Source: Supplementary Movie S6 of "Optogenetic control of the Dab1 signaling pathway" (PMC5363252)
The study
The authors built opto-Dab1, the mouse signalling adaptor Dab1 fused to Cry2olig, a plant-derived domain that oligomerises in blue light, and to a fluorescent protein. They use it to switch on Dab1 with light, without its usual extracellular trigger Reelin, and test what this does in cell lines and neurons.

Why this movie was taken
It tests light delivered to one small spot on a neurite of a cultured primary cortical neuron from an embryonic day 15 mouse. The neuron expresses opto-Dab1-mCherry, was cultured for one day and was then starved in B27-free medium for 6 h. Left panel: confocal opto-Dab1-mCherry (red, excited at 561 nm, which is not the activating light). Right panel: bright field of the same view. The white circle (about 1.7 µm across) marks the spot irradiated repeatedly with a 488 nm laser. The printed clock runs from -245 s to 400 s, 5 s per frame; negative times are before irradiation. Scale bar 10 µm.

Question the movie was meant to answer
Does local irradiation of opto-Dab1 at a neurite change the neuron's shape, membrane activity or opto-Dab1 distribution, and if so where and when?

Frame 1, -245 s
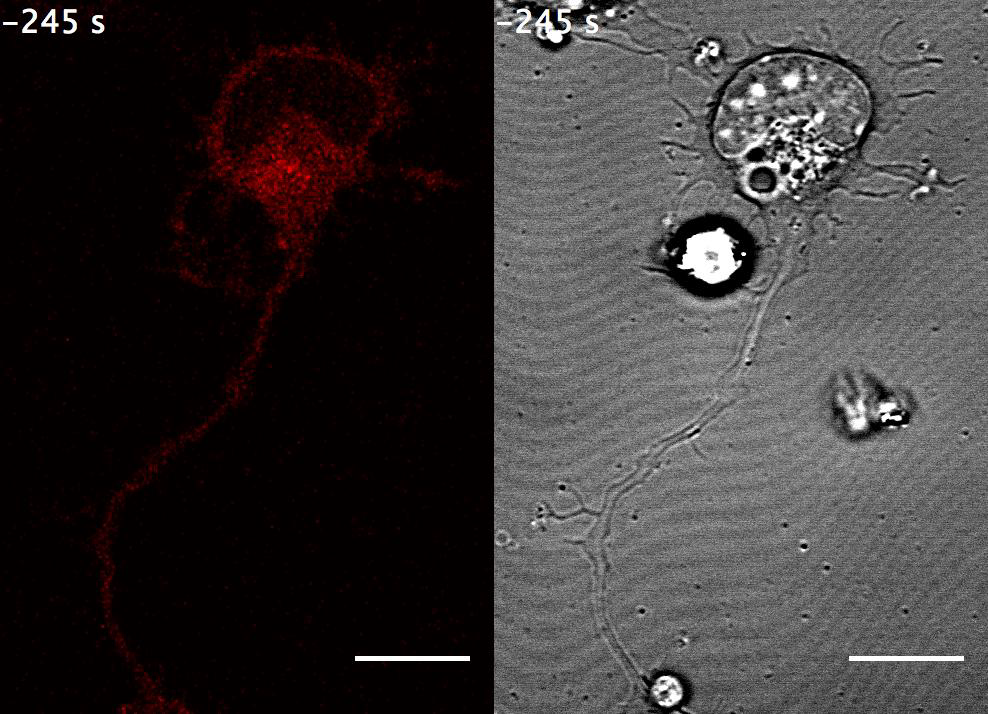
This is a young cortical neuron whose shape is still being set by actin at its edges and microtubules along its processes. Normally Reelin clusters its receptors ApoER2 and VLDLR, and Dab1 bound to their tails is then phosphorylated by Src-family kinases such as Fyn. Phospho-Dab1 recruits PI3K, Crk/CrkL and Nck, linking the signal to Akt, Rap1 and actin. Here Cry2olig should replace Reelin by clustering Dab1 directly, so lighting one small spot asks whether a local signal produces a local response. Removing insulin-containing B27 probably lowers background PI3K activity.

The neuron is at its unstimulated baseline. Opto-Dab1-mCherry fills the cytoplasm and is largely excluded from the nucleus, leaving a thin rim around it. It is strongest in the thicker, granule-rich cytoplasm where the main neurite leaves the soma, which may largely reflect cell thickness. It continues down the neurite as a weak, fairly even signal without obvious clusters, as expected if it is still unoligomerised, though small ones would be hard to see in this noise. Fine filopodia-like protrusions surround the soma, and the otherwise slender shaft already carries a forked side branch and a few short spurs. Any light-induced protrusion must therefore be judged against this existing activity.

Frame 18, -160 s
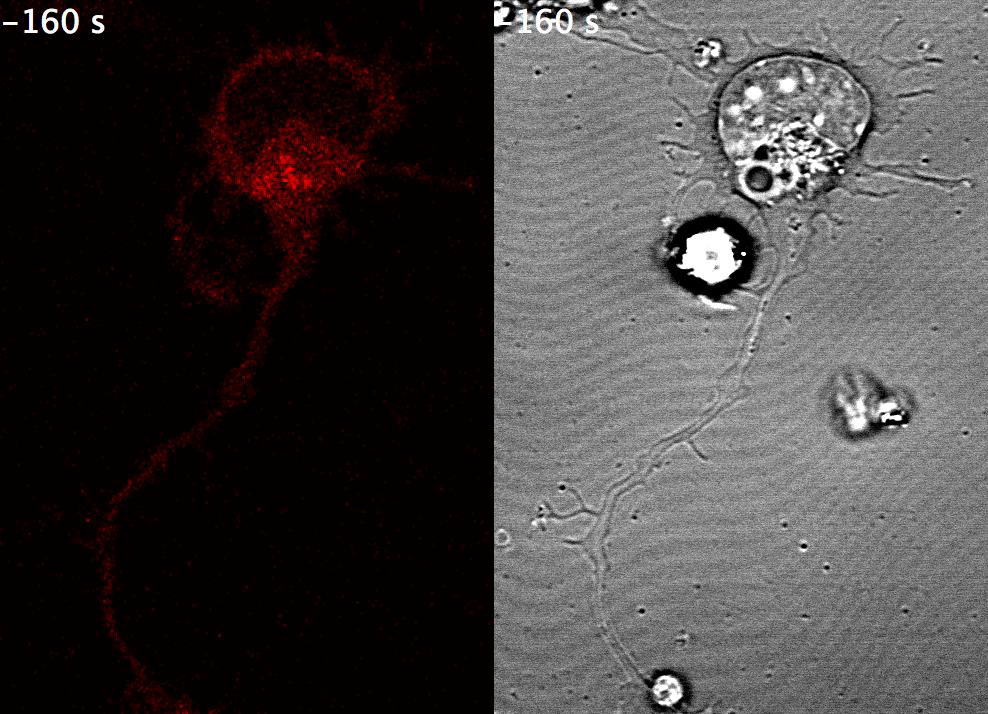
The neuron is already remodelling its edges without blue light, so this interval measures its spontaneous activity. On the far-side process, a bright folded swelling rich in opto-Dab1-mCherry travels about 1.5-2 µm toward the soma by -195 s, roughly 2 µm per minute, and then fades. The process is left as a thin, straight fibre whose tip has barely moved. This fits a small ruffle carried back by retrograde actin flow, although a travelling organelle cluster could look similar. A second ruffle rises from about -175 s beneath the refractile round body, probably debris or a dead cell, that lies against the proximal neurite, and by -160 s it is a bright fold along the body's lower rim. The short spur partway along the main neurite stands out more clearly and may have lengthened slightly.

Granules beside the nucleus and in the proximal neurite keep rearranging, which fits motor-driven organelle traffic and suggests the cell is still active after starvation. The main neurite keeps its course and forked branch. Opto-Dab1 remains diffuse there and strongest in the perinuclear cytoplasm, with no persistent clusters, so 561 nm imaging has not visibly oligomerised it. A response to light will have to exceed this restlessness or be confined to the irradiated spot.

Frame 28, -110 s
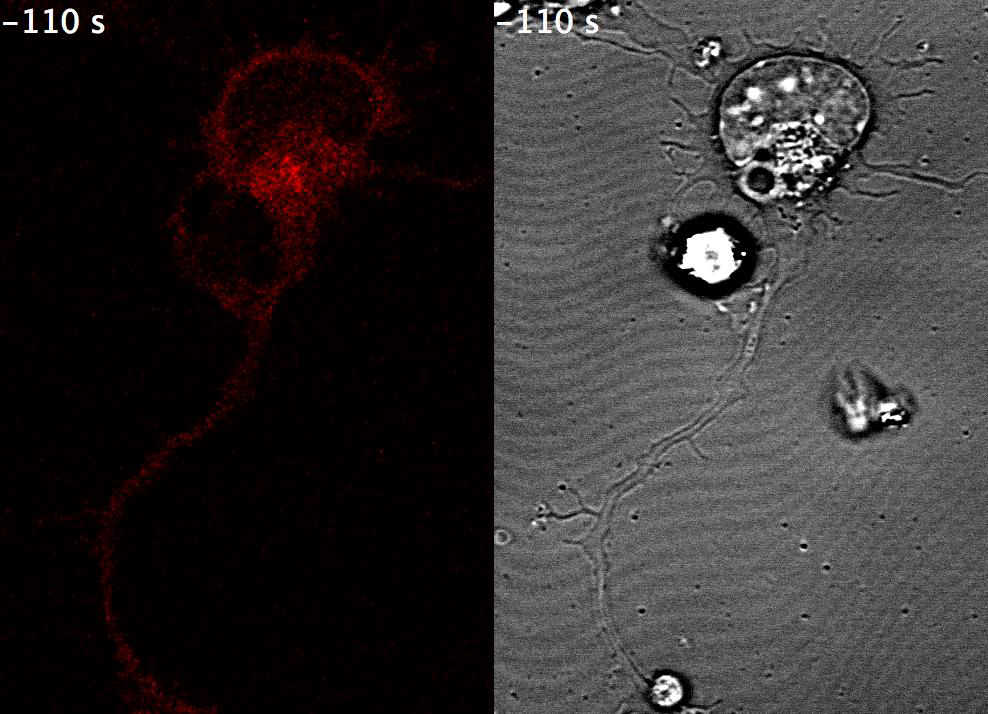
The neuron is spreading actin-rich membrane around the refractile round body that lies against its proximal neurite. The bright curved fold at the edge of this lobe, probably a ruffle, sweeps toward the neurite, briefly reaches it near -135 s, then breaks into smaller folds. By -110 s a thin sheet fills the angle between body and shaft. Opto-Dab1-mCherry now runs continuously from the lobe into the neurite at this lower junction, so cytoplasm has entered the sheet, although the body itself may shade some signal. Rac- and Arp2/3-driven actin assembly typically produces such ruffling within tens of seconds, and contact with the body may promote it.

The far-side process has now started to lengthen: its bent outer end advances by more than 1.5 µm and leaves the field. Opto-Dab1 stays diffuse, without persistent clusters. Large membrane movements therefore occur before blue light, and ruffling alone cannot be taken as a Dab1 response.

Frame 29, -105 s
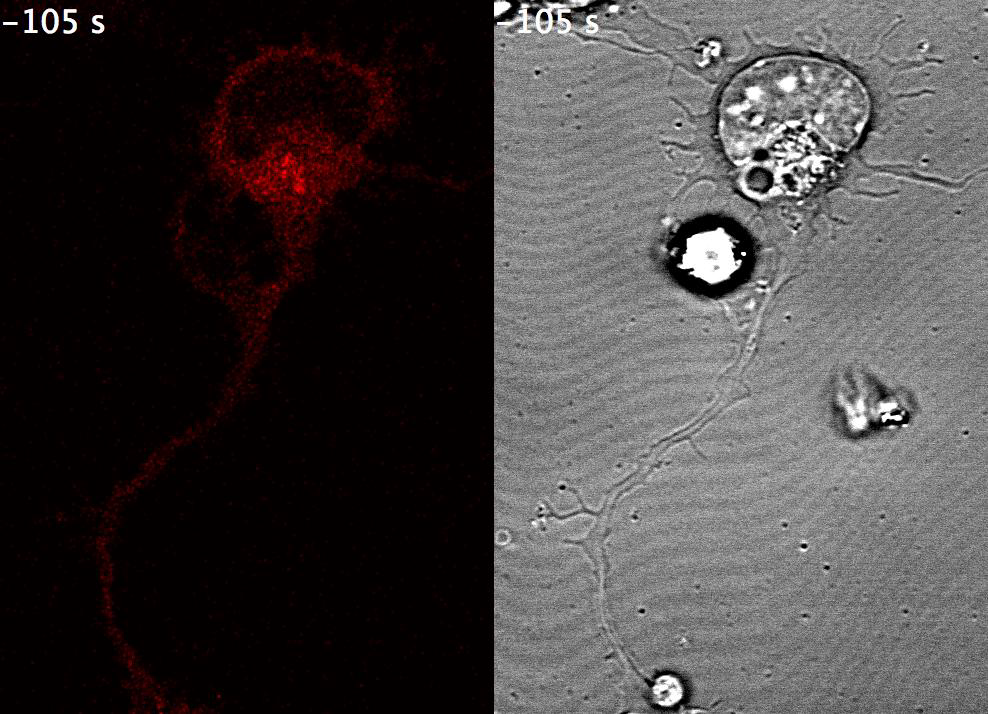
The neuron keeps remodelling the thin membrane between the round body and its proximal neurite, and within 5 s the small folds there have changed places. The fold under the body has given way to a fine edge slanting down to the shaft, and short bright folds now lie closer to the neurite. Such quick turnover fits ruffles collapsing and re-forming as actin assembles and flows back, though membrane tension could also be pulling the sheet's margin taut.

Opto-Dab1-mCherry looks weaker along the body's lower rim and fills the wedge where the sheet joins the shaft. That would fit cytoplasm settling into the junction, but one noisy frame cannot separate this from flicker.

Granules below the nucleus shift again, consistent with continuing organelle movement. The side branch and spurs barely change, but a short spike now stands out from the distal shaft, probably a new filopodium, so spontaneous activity is strongest near the soma without being confined to it. Opto-Dab1 forms no convincing clusters.

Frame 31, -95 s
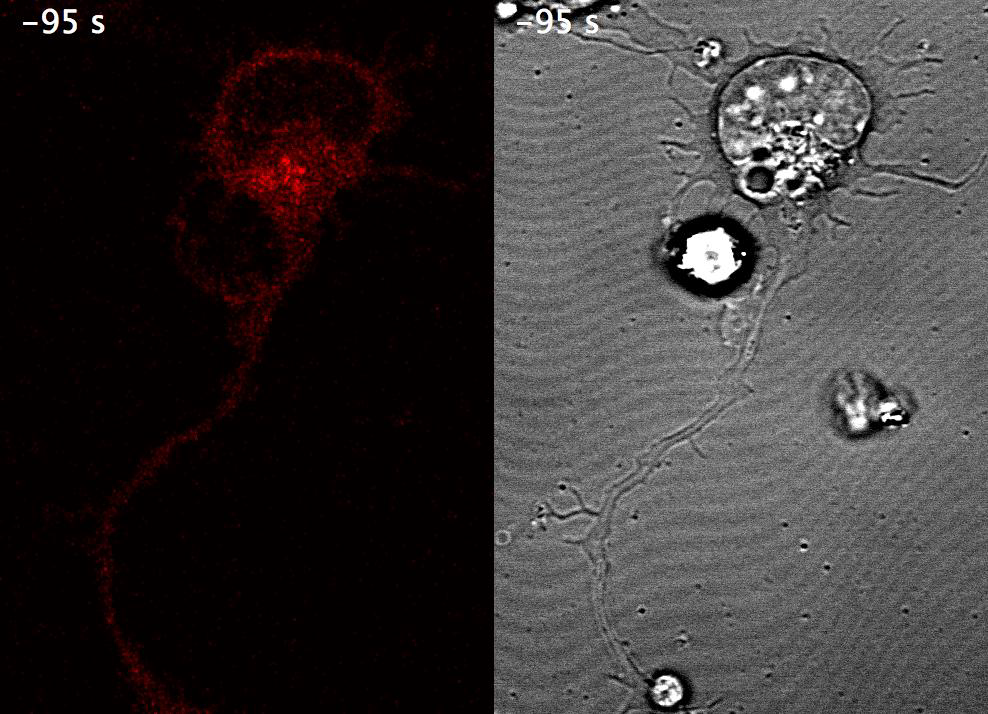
The neuron is still turning over the membrane sheet in the angle between the round body and the proximal neurite, now pushing its margin out as a lobe. The taut slanting edge becomes ragged within 5 s, and by -95 s a rounded, bright-rimmed lobe lies against the shaft. Renewed actin assembly behind a ruffling margin would fit this speed, although release of edge tension could also let the membrane round up.

Opto-Dab1-mCherry follows the lobe. Its signal in the wedge beside the shaft has about doubled since -110 s, while the body's lower rim stays weaker, so cytoplasm is probably shifting from the rim into the new sheet. No convincing clusters form within it.

The shaft just beyond the side branches also becomes more uneven, with a small irregular thickening where its outline had been smoother. Farther along, the spike seen at -105 s has gone and another stands on the opposite side of the shaft. Passing organelles or small local actin bursts could cause these changes; opto-Dab1 shows no matching accumulation. Spontaneous remodelling before blue light therefore extends along the neurite, where the shaft otherwise keeps its course and side branches.

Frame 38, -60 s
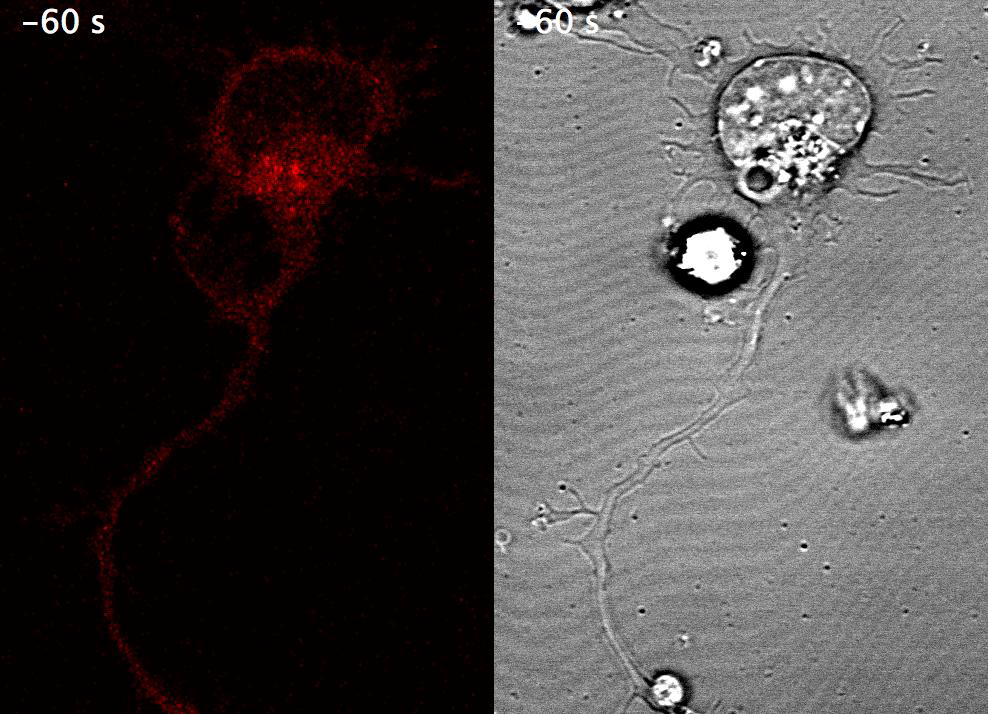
The neuron first pushes the sheet between the round body and the proximal neurite farther out, then withdraws it. The lobe breaks into streaky folds within 5 s, yet the folds reach their lowest point along the shaft at about -85 to -80 s, and opto-Dab1-mCherry in this outer part peaks at the same time. From -75 s the outer signal falls back to its earlier level by -60 s, while compact bright folds and a stronger opto-Dab1 rim gather under the body, so cytoplasm probably left with the membrane. Actin disassembly and retrograde flow outpacing assembly could explain this, as could loss of adhesion. The adjoining shaft now has a smoother, sharper outline.

The far-side process has stopped advancing: its curved outer end is gone, and a straighter process ends inside the field, so it too has gone from extension to retraction.

The thickening beyond the side branches has smoothed out, so it was transient. Side branches persist and opto-Dab1 shows no lasting clusters. The dark baseline therefore includes retraction as well as protrusion, and neither alone would mark a light response.

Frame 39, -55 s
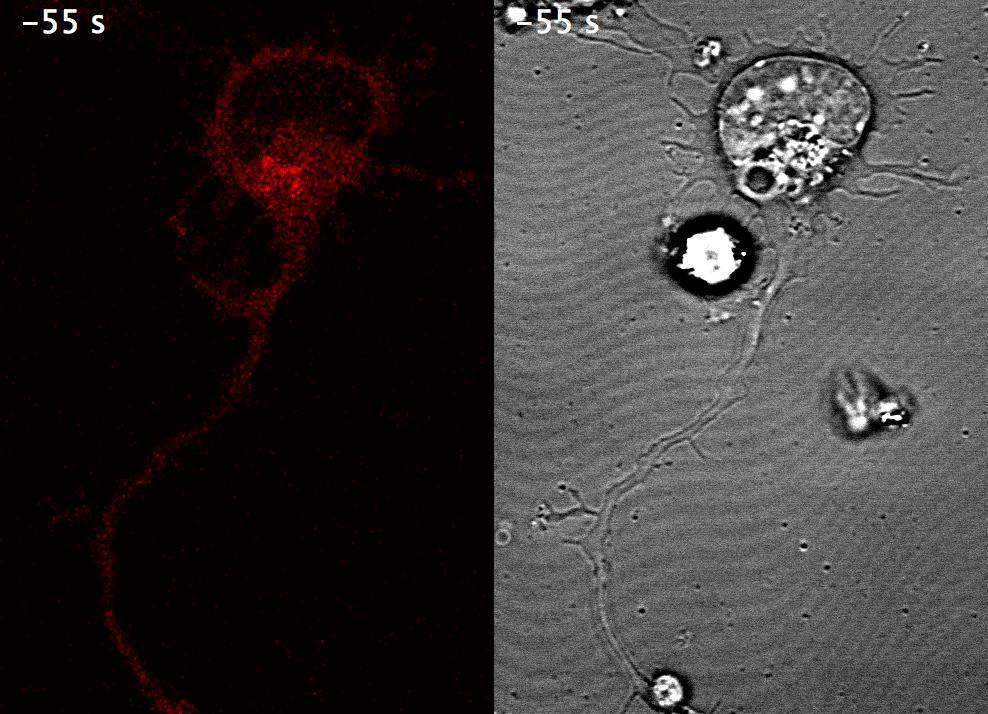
The neuron is still folding membrane under the round body, but its overall form barely changes in these 5 s. The loose folds there regroup into a tighter patch, and a small bright fold now sits against the proximal shaft. This fits continued actin turnover after the sheet's withdrawal, with no new lobe pushed out. Opto-Dab1-mCherry in the wedge beside the shaft drops by about a third and the body's lower rim looks slightly thinner, so the last cytoplasm is probably draining from the sheet, though one frame is noisy.

Granules below the nucleus and the outlines of the side branches look darker mainly because the transmitted light is dimmer in this frame, so this is not a change in the cell. Just beyond the branches, the smooth bright shaft of -60 s has given way to small dark marks; passing organelles or a slight local change in shape could cause this, but one frame is not enough to call it a thickening. The forked branch and spurs keep their positions, and opto-Dab1 remains diffuse in the neurite without convincing clusters, so the shaft remains fairly quiet.

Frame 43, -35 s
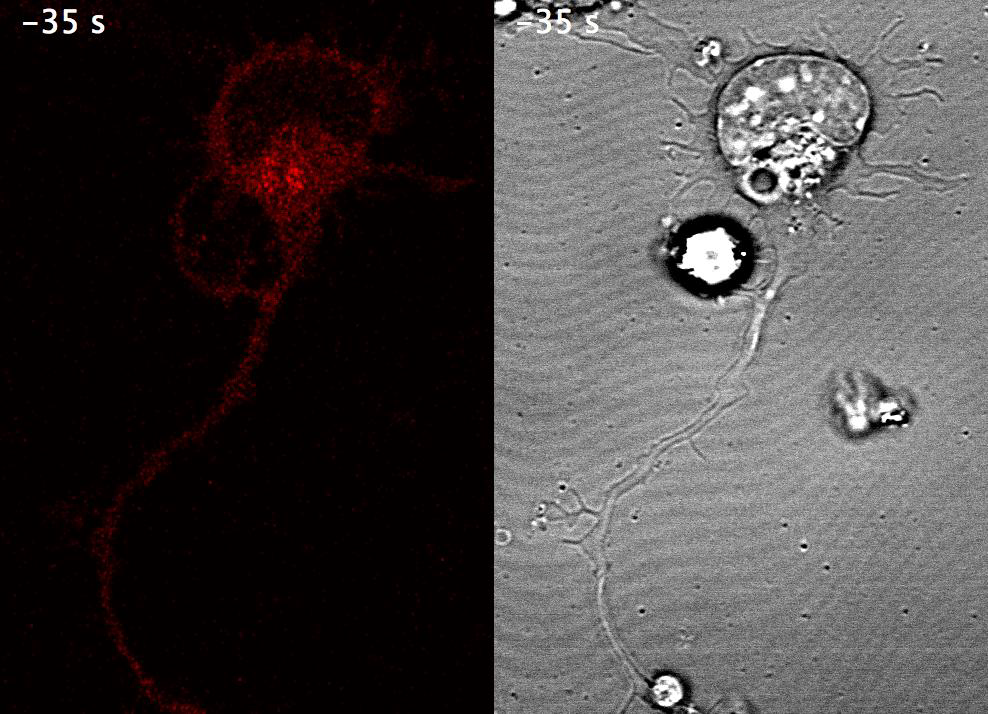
The neuron completes the withdrawal of its membrane sheet under the round body. The tight patch of folds first draws into a bright streak near the body's lower rim. By -45 s a thin margin stretches from there to the shaft, then pulls up against the body, leaving only short folds at the rim by -35 s. Opto-Dab1-mCherry moves up with it, so the lower wedge now hugs the body more closely. This stepwise inward movement fits retrograde actin flow and myosin contraction outpacing assembly, or progressive loss of adhesion.

Fine curved folds remain between body and shaft, so activity has shifted inward rather than stopped. The shaft just below the junction stays refractile, perhaps because retrieved membrane and cytoplasm thicken it, but opto-Dab1 shows no clear matching rise.

Below the soma, fine filopodia-like processes have become more distinct, probably new local actin growth. The forked side branch is also active: its outer part, a single process at -45 s, breaks up at -40 s and has two prongs by -35 s, perhaps as a small actin sheet opens between them. The mid-shaft spur persists, and opto-Dab1 forms no lasting clusters, so the shaft itself remains a usable pre-light baseline.

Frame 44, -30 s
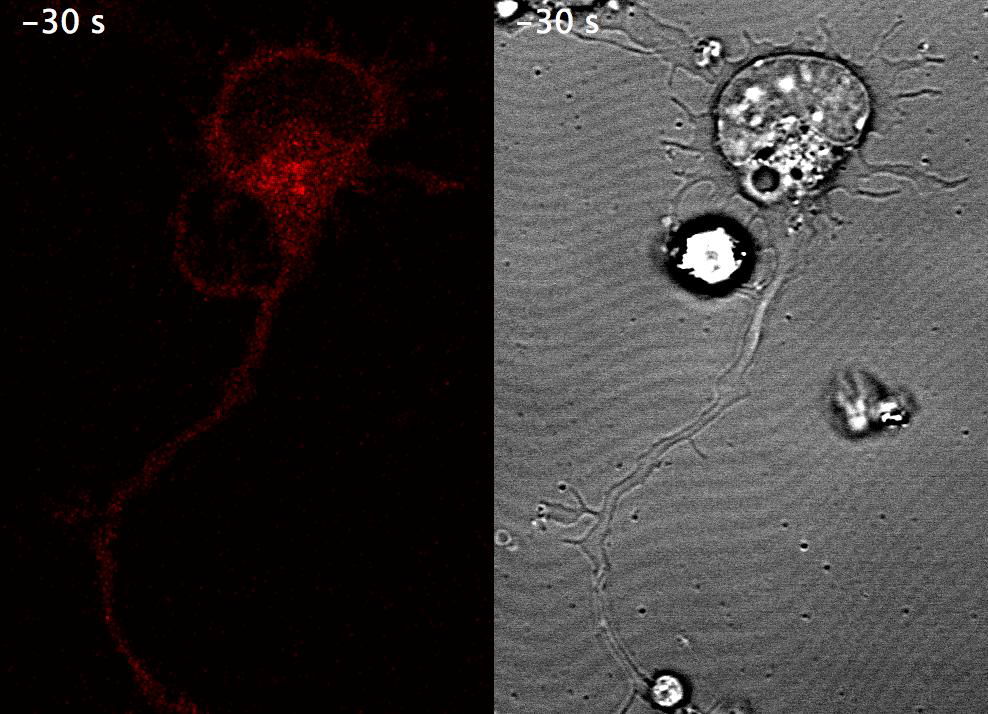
The neuron shows little clear remodelling of its main outlines in these 5 s. Granules beside the nucleus and the fine edges of the shaft look darker, but the transmitted light is dimmer in this frame, so this is not a change in the cell, and the apparently wider shaft beyond the side branches cannot be taken as swelling. The refractile stretch below the junction starts to dim at unchanged focus, while opto-Dab1-mCherry there stays level. A slight flattening of the shaft after the sheet's withdrawal would fit better than loss of cytoplasm.

Only short folds remain between the round body and the shaft, with no new sheet, which fits the withdrawal having ended. The two prongs at the end of the forked branch are now clear parallel edges, while the branch point and the mid-shaft spur keep their positions, probably held by microtubules or adhesions over this interval. Opto-Dab1 may look brighter beside the nucleus, but this is within frame noise, and the neurite signal stays diffuse without convincing clusters.

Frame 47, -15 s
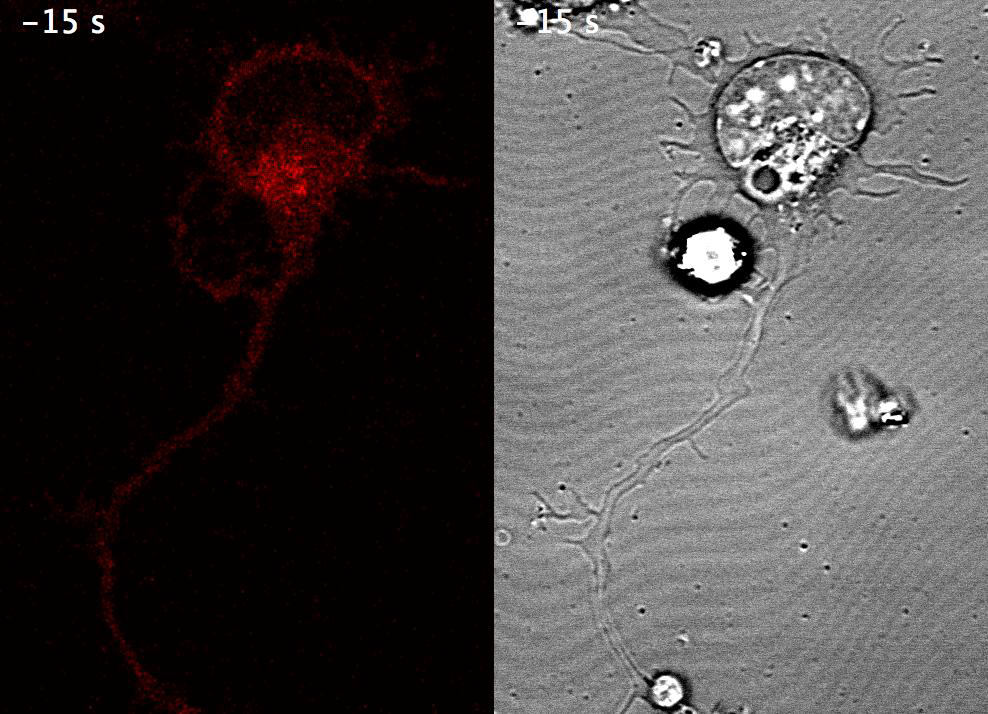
The neuron is now remodelling the tip of its forked side branch, still without blue light. At -30 s two edges framed the outer part of the fork. By -20 s they have given way to a single narrower prong, and a fine filopodium-like spike points away from its tip. Both features persist at -15 s, so this is more than flicker. Loss of a small actin sheet between the edges, with filament bundling into a spike, would fit, though one prong may simply have folded against the other. The branch point holds its place, probably stabilised by adhesion or microtubules. The neurite's branches therefore remodel spontaneously even while its shaft stays steady.

Against the proximal shaft, a compact bright fold appears at -25 s and shifts toward the round body by -15 s, so ruffling there continues on a small scale without a new sheet. The mid-shaft spur is steady. Opto-Dab1-mCherry stays diffuse along the neurite, with no persistent clusters.

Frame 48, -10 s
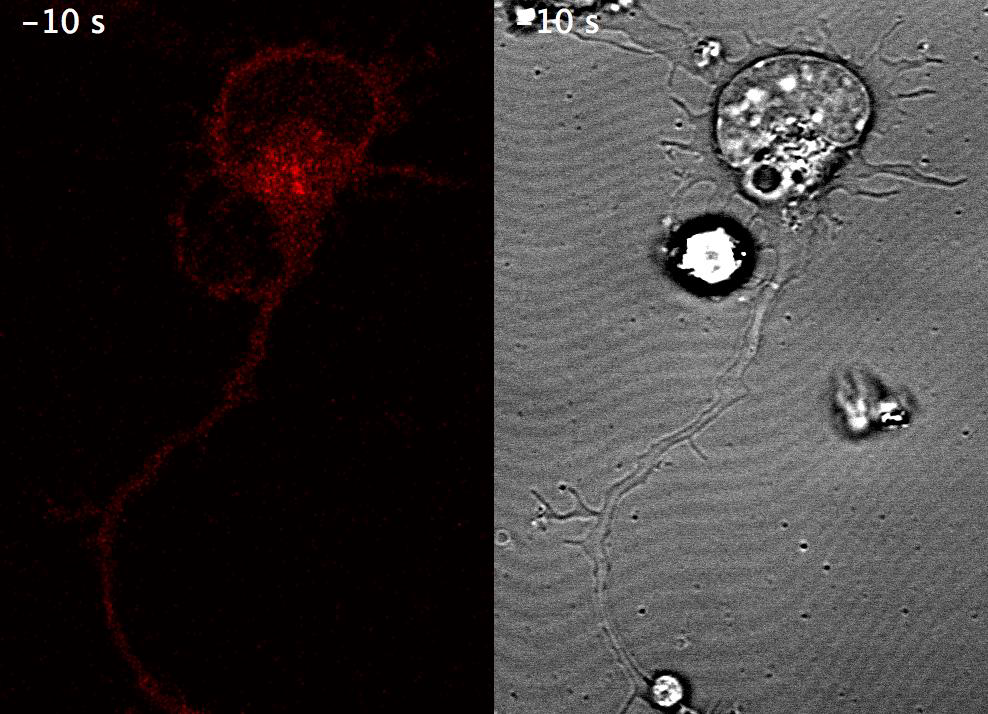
The neuron changes little along the neurite in these 5 s. The shaft edges, the mid-shaft spur and the side branches look darker and crisper mainly because the transmitted light is dimmer in this frame. The small corner where the shaft bends was already present and has not clearly grown. The side branch keeps its single outer prong, and the filopodium-like spike at its tip is still extended, which supports a real change of shape there rather than a difference in visibility.

The compact fold beneath the round body shrinks to small bright points, and no new sheet replaces it yet. This probably reflects continued small-scale actin turnover at a site that has ruffled repeatedly.

Opto-Dab1-mCherry remains strongest in the cytoplasm beside the nucleus and diffuse along the neurite. Its patchiness there is within frame noise, with no convincing clusters, as expected if Cry2olig has not yet been activated.

